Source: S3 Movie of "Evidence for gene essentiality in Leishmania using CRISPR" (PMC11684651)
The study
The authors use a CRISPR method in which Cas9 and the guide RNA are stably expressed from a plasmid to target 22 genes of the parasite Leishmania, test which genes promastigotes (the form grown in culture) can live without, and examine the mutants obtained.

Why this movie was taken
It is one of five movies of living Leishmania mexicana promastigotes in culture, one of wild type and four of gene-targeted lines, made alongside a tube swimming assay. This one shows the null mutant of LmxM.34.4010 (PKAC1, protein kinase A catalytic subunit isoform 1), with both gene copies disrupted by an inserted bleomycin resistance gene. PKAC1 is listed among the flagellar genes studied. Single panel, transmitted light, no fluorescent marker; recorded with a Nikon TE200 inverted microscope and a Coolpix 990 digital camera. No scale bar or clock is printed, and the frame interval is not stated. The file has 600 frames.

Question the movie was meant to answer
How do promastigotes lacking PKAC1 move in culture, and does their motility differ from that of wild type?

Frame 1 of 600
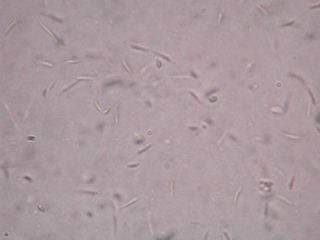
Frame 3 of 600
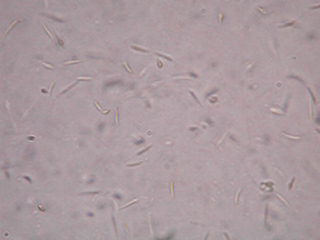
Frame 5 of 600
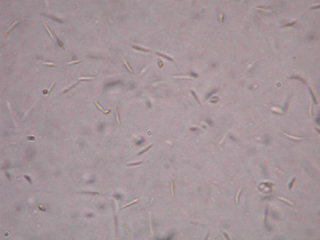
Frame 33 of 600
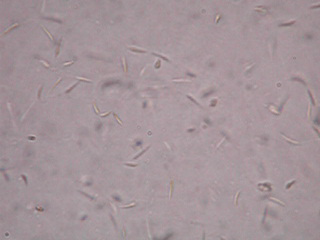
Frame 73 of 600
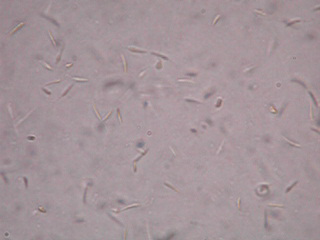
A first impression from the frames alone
Near-uniform loss of swimming, with no wild-type-like swimmer crossing the field. Frames: the same neighbours remain together from start to end, and no cell I could follow enters, leaves or crosses the field on a swimming path. Earlier tracking found about one 30-frame stretch in a thousand above a body length, against over a third in wild type (S1). Established: an earlier partial knockout swam slowly. Inference: full loss gives near-paralysis rather than slower swimming, and it appears uniform, arguing against a mix of edited and unedited cells. Poor health of this culture or an off-target effect could also give uniform immotility.

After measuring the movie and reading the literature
Parasites lacking PKAC1 wiggle but barely swim
In this one film none of the tracked Leishmania cells lacking one protein kinase A subunit swims off as wild-type cells do, which the source paper already reports, but the film cannot show that every cell is equally affected, and the paper's own tube test finds a few that get through.

What cannot be tested here comes first. There is one PKAC1 movie, one field, no viability dye, no add-back that I found and no printed clock or scale. The loss of swimming is seen; its cause is not tested by the film.

Wild-type Leishmania mexicana promastigotes are pulled through the medium by a long flagellum. A 45-frame projection of S1 is crossed by curved trails. Twelve projections of the PKAC1-null movie, frames 7-594, show only compact smudges that wobble and tip. Tracking agrees: 0 of 1124 thirty-frame segments (212 track fragments, about 65 cells at once) exceed a body length, against 159 of 647 in wild type, 125 of 424 in the CALP1.1 null, 28 of 838 in the calmodulin partial mutant and 0 of 515 in the CMF6 null. Camera dirt was masked, drift is negligible and frames are not duplicated. The observation holds for this field.

The interpretation holds in part. The cells are not inert. Over longer spans they creep: 27 of 75 long tracks end more than a body length from their start, and the largest mover covers about a body length in 60 frames while visibly bending. Sixteen of 75 long tracks spread more than a one-speed random walk allows, but most of the fastest contain link jumps, so unequal motility is only suggested.

Uniform paralysis is not established. In the authors' tube assay PKAC1-null cells arrived at 2-3% of wild-type numbers from 1.5 h, while fixed wild type never arrived. If swimmers were 3% as common as in S1, a field of this size would show none about half the time. The absence of a swimmer is therefore weak evidence against a mixed population, although a swimmer fraction above about 5% is unlikely. The absence of a clear wild-type PCR band in four clones is the better evidence. Poor health is unlikely, given growth close to wild type and normal shape.

The main finding is already in print. The source says the cells are 'largely motionless or wiggled in a slow speed', citing this movie, and Fig 6A quantifies the defect. Beneke et al. reported reduced swimming in a line they called a partial knockout; the source attributes that label to primers shared with PKAC2, so comparing partial with full loss is unsafe. Fochler et al., not opened, is described by a reviewer as finding defective beating in an independent null.

What remains is a set of counts and one open question: are the tube arrivals real swimmers? Tracking and genotyping those cells, with an add-back, would decide.

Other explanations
1. Uniform near-paralysis of every cell (about 12%). For: 0/1124 segments; no trails; 4 of 4 clones lack a clear wild-type PCR band. Against: tube arrivals when fixed cells give none; 'largely motionless or wiggled'; visible bending; possible unequal spread.
2. Poor culture health (about 6%). For: one field, no dye. Against: growth close to wild type (doubling 11.3 vs 10.09 h), normal shape, swimming assay performed at least three times.
3. Off-target or clonal effect (about 5%). For: no add-back seen. Against: a reviewer says an independent PKAC1 null by another method beats defectively (that paper not opened).
4. Artefact (about 2%). Wild type passes the same measurement and dirt is masked. Unequal frame rates are not formally excluded.

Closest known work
Nearest: PMC11684651 (source, opened): same movie, same conclusion. Left as new: only the counts (0/1124 vs 159/647), the slow creep and the limit on swimmer fraction.
PMC6615630 (Beneke 2019, opened at passages): deletion of LmxM.34.4010 ('partial KO only') and of a PKA regulatory subunit reduced swimming speed. Same gene and direction; here the defect looks stronger, but the 'partial' label may be a primer error, so a partial-versus-full contrast is unsafe.
Fochler et al., bioRxiv 2023 (not found in PMC, not opened; through): PKAC1 null with defective flagellar beating and a similar phenotype.
PMC11006142 (opened at passages): PKAR1 seems to tether PKAC1/2 to the flagellum; the paper's own phenotype is cell rounding via PKAR3/C3.
PMC5110981 (abstract opening only): cAMP reverses the flagellar wave in reactivated Leishmania; related pathway only.

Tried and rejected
Repeated frames: rejected. Camera dirt: real, masked. Drift: negligible. Swimmers missed by the tracker (limit 5 px/frame): no trails in 12 projections. Heterogeneity test: nominally positive, 16/75, but 13 of the 16 fastest tracks have two or more link jumps, so not relied on. S2 orientation data: 34 tracks and another background, not relied on. My earlier statement that about 2 swimmers in 212 tracks were expected treats fragments as cells (P of none 0.10); the cell-based figure of about 0.7 is the better one, though it is less decisive.

